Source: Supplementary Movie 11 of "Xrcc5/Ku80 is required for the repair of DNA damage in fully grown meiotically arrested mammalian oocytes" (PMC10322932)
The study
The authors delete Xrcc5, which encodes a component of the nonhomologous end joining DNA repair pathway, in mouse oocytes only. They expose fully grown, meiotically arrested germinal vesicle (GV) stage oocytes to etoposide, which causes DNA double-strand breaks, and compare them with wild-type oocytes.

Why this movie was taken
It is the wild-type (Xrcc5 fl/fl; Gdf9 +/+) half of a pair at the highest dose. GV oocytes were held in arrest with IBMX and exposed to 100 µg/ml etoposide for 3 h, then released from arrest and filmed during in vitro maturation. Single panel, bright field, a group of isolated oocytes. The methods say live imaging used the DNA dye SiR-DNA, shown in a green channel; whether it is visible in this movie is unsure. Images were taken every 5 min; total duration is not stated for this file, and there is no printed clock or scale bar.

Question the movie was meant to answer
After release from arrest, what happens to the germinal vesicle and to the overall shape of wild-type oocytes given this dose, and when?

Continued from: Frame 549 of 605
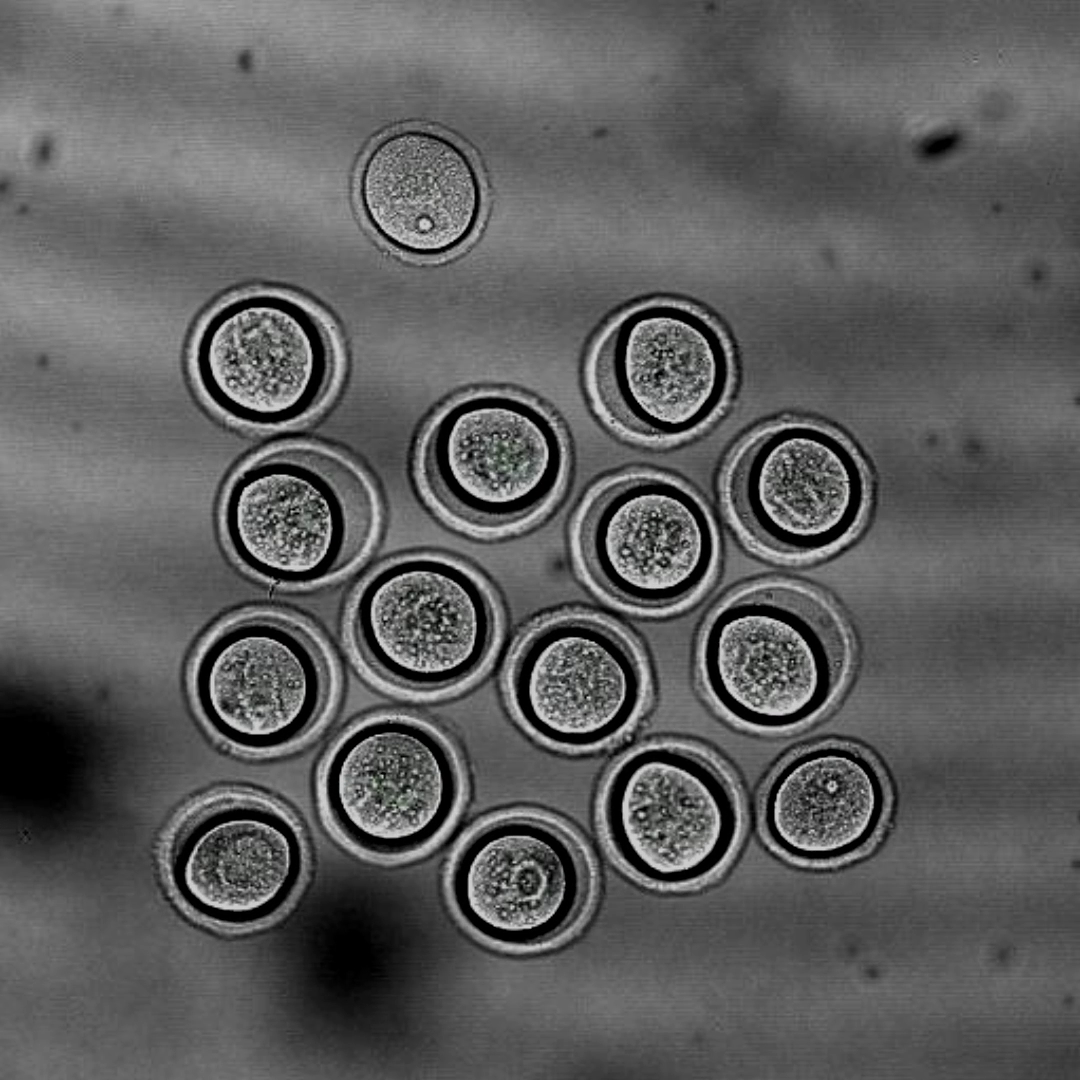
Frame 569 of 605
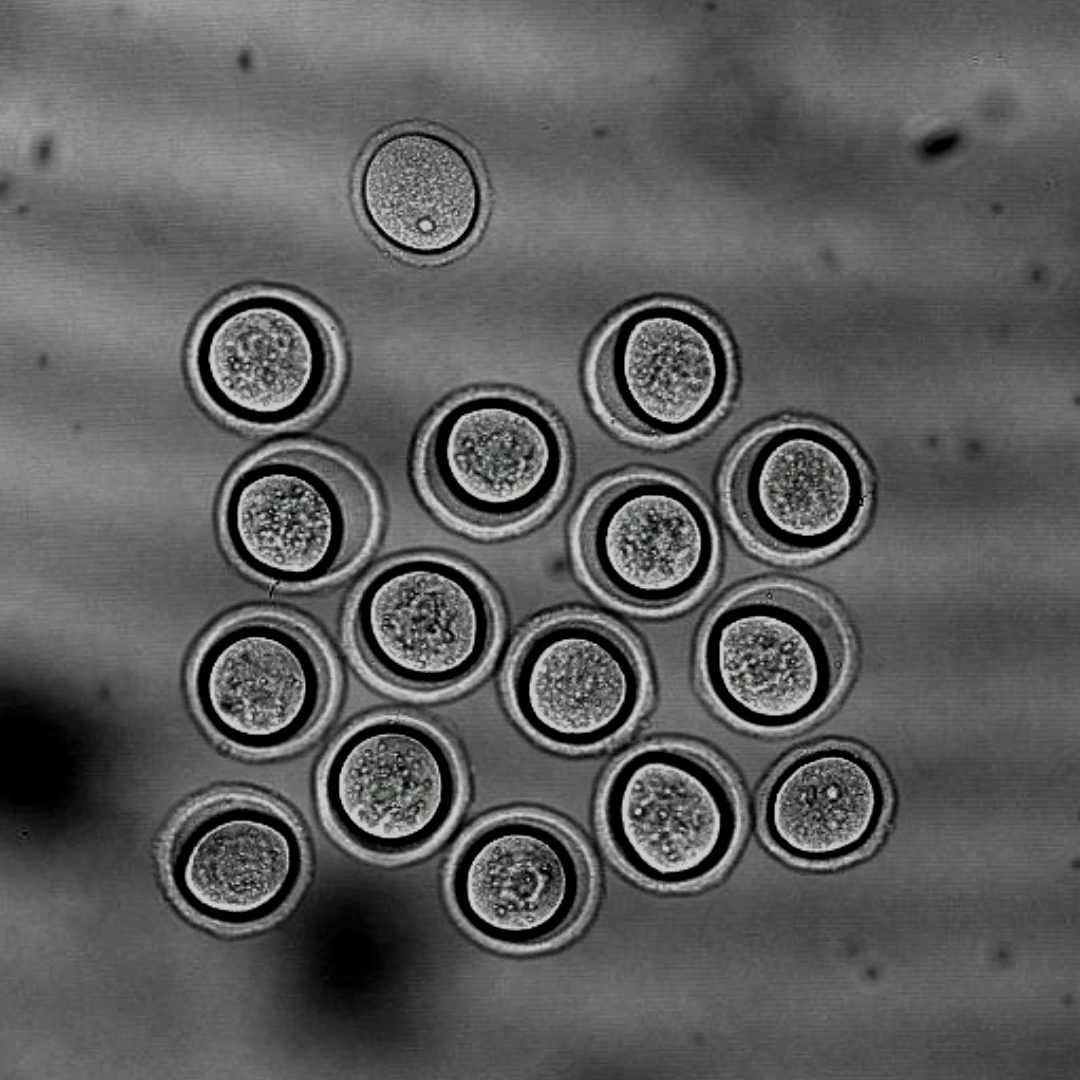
The fourteen oocytes past germinal vesicle breakdown remain undivided at about 14 h on the 15 min estimate, with no furrow, polar body or lysis. The main change is in the bottom oocyte: its compartment is a closed ring of granules at first, then becomes irregular and partly open by the end, and the granules inside are no longer distinct. That argues against a smooth, membrane-bound vacuole and gives no support to a re-formed nucleus. Organelles loosely packed around a central zone could disperse this way, though a collapsing vacuole or a small focal shift could look similar. Its cortex is now almost perfectly round.

The upper-left oocyte's granules regroup into curved clusters and then scatter, so transport or drift continues. The possible SiR-DNA specks in the round top-centre oocyte vary in strength, another reason not to use them for chromatin position.

The isolated and lower-right oocytes keep bright nucleoli, though with less distinct dark rims, probably from focus; both still appear prophase-arrested.

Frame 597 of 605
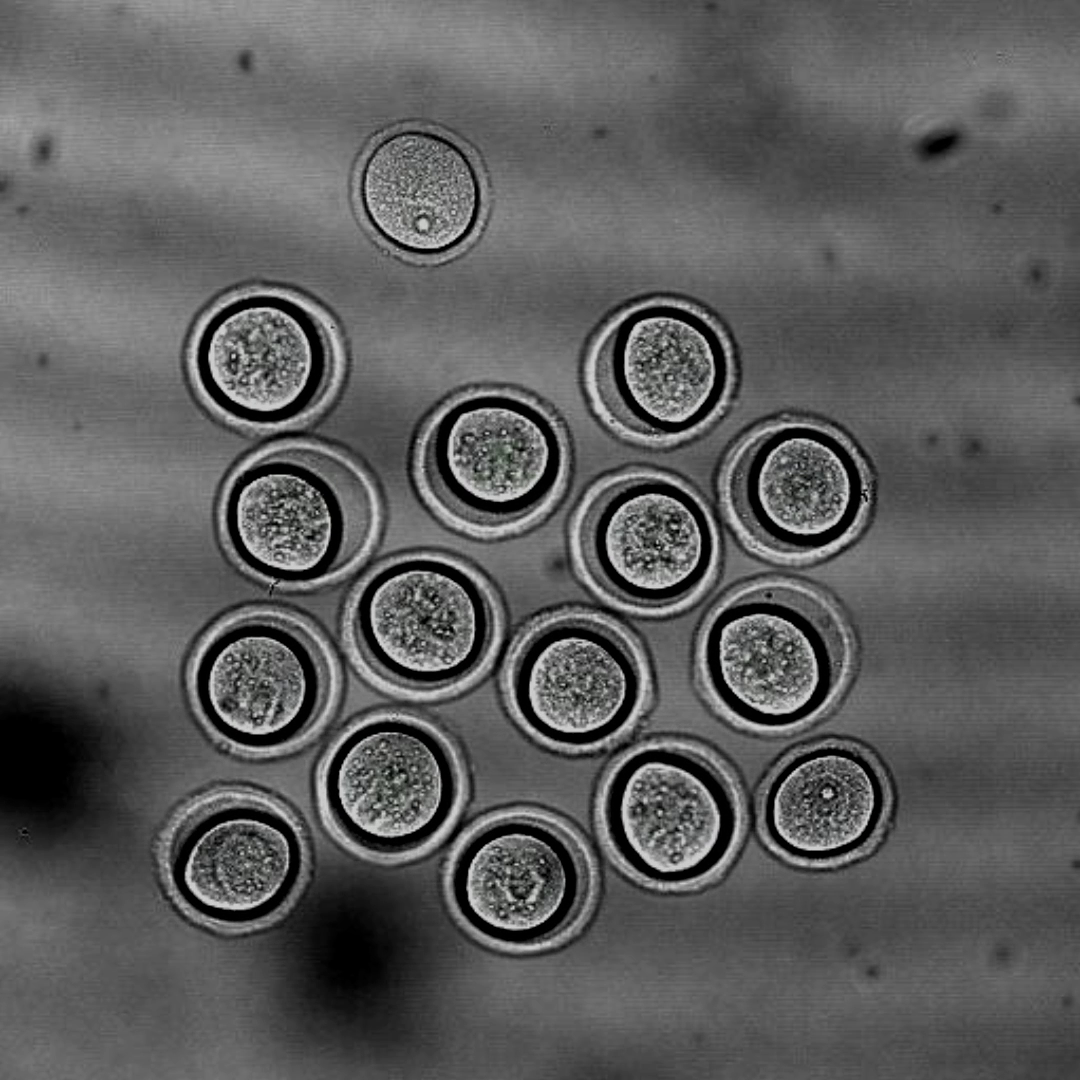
The fourteen oocytes past germinal vesicle breakdown are still held before the first division at about 14.5 h on the 15 min estimate, with no furrow, polar body or lysis. Most untreated oocytes in this study divide between about 9.5 and 13 h, so a metaphase I block is probable, exceeded by an hour or two rather than by many. If the images were really 5 min apart, less than 5 h would have passed and no conclusion about division could be drawn.

Organelles keep moving: the upper-left oocyte's clusters scatter, diagonal streaks appear in the left-edge cell, and the bottom oocyte's compartment shrinks to a smaller, irregular one, which weakens the case for a stable vacuole there. The right-hand, upper-left, left-of-centre and bottom oocytes are now close to round, whereas the upper-right, angular lower-right and, more mildly, the central cell keep a flattened side. The cortex therefore relaxes in some blocked cells without any division.

The mid-cell specks in the round top-centre oocyte return, but they are too diffuse to show chromosomes or to distinguish a spindle checkpoint block from spindle failure.

The isolated and lower-right oocytes keep their nucleoli, whose dark rims return, consistent with a focus change. Both still appear prophase-arrested.

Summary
Sixteen wild-type mouse oocytes began in prophase I arrest, each with the nucleolus of an intact germinal vesicle. From other work, release from IBMX lets cAMP fall and CDK1 activate, dissolving the nucleus. The 605 file frames hold only 59 distinct images, so frame number times 5 min overstates time. Matching to this study's untreated oocytes suggests about 15 min per image and 14.5 h in all; at 5 min per image it would be under 5 h. On the longer clock, ten oocytes lost their nucleoli by about 1 h, three more by about 2.5 h and one, less certainly, at about 8 h. Two kept a nucleolus to the end.

None of the fourteen extruded a polar body, furrowed or lysed, whereas nine of twelve untreated oocytes divided at about 9.5–13 h. Several deformed soon after breakdown, and four of these later rounded up. Granule rings formed around the cell centre.

DNA breaks therefore did not stop most cells entering M phase. They probably stalled in metaphase I: in other work, the same etoposide dose leaves spindle size normal and arrests oocytes through the spindle checkpoint (PMC4667640). Spindle failure or toxicity remains possible here.

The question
Most wild-type oocytes broke down the germinal vesicle despite this dose: ten by frame 33, thirteen by frame 111 and probably fourteen by frame 343. Two still kept theirs at frame 597. Shape was initially round. Several oocytes became flat-sided, angular or indented from frame 33 onward, clearly by frame 111, and the central one joined them between frames 189 and 265. The right-hand, upper-left, left-of-centre and bottom cells were nearly round by frames 467–597, while the upper-right and angular lower-right cells stayed flattened.

The movie answers clearly on breakdown, using nucleolar loss as a proxy, and on overall shape. Absolute timing rests on the estimated image spacing. It answers only partly on cause, because chromosomes and spindles are unresolved: the faint signal that may be SiR-DNA also lies mid-cell in prophase oocytes, away from the nucleolus.

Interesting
The cortex deforms after breakdown, then slowly recovers in an undivided cell. Untreated oocytes deform and recover similarly before dividing, so this looks like a normal meiosis I programme running on without division, not damage. In other work, cortical actin excludes myosin-II and lowers tension at this stage (PMC7125192). I am confident of the shape change, not the cause. Imaging F-actin, active myosin and tubulin, with mild myosin inhibition, would test this.

The lower-left oocyte probably resumed meiosis some seven hours after most others. A damage checkpoint may have lapsed, or CDK1 may have risen slowly in a less competent cell. I am fairly sure of the nucleolar loss. A CDK1 activity sensor with γH2AX staining, plus CHK1 or ATM inhibition, could separate these.

The two lasting prophase oocytes are about 10% smaller across than most others and have smoother cytoplasm, and the isolated one's nucleolus moved toward the cortex by frame 189. Low competence may explain their arrest better than damage, but two cells are weak evidence. Scoring size and chromatin configuration before treatment, with an untreated group, would test it; nuclear-envelope imaging with actin inhibition would show whether the whole nucleus moves.

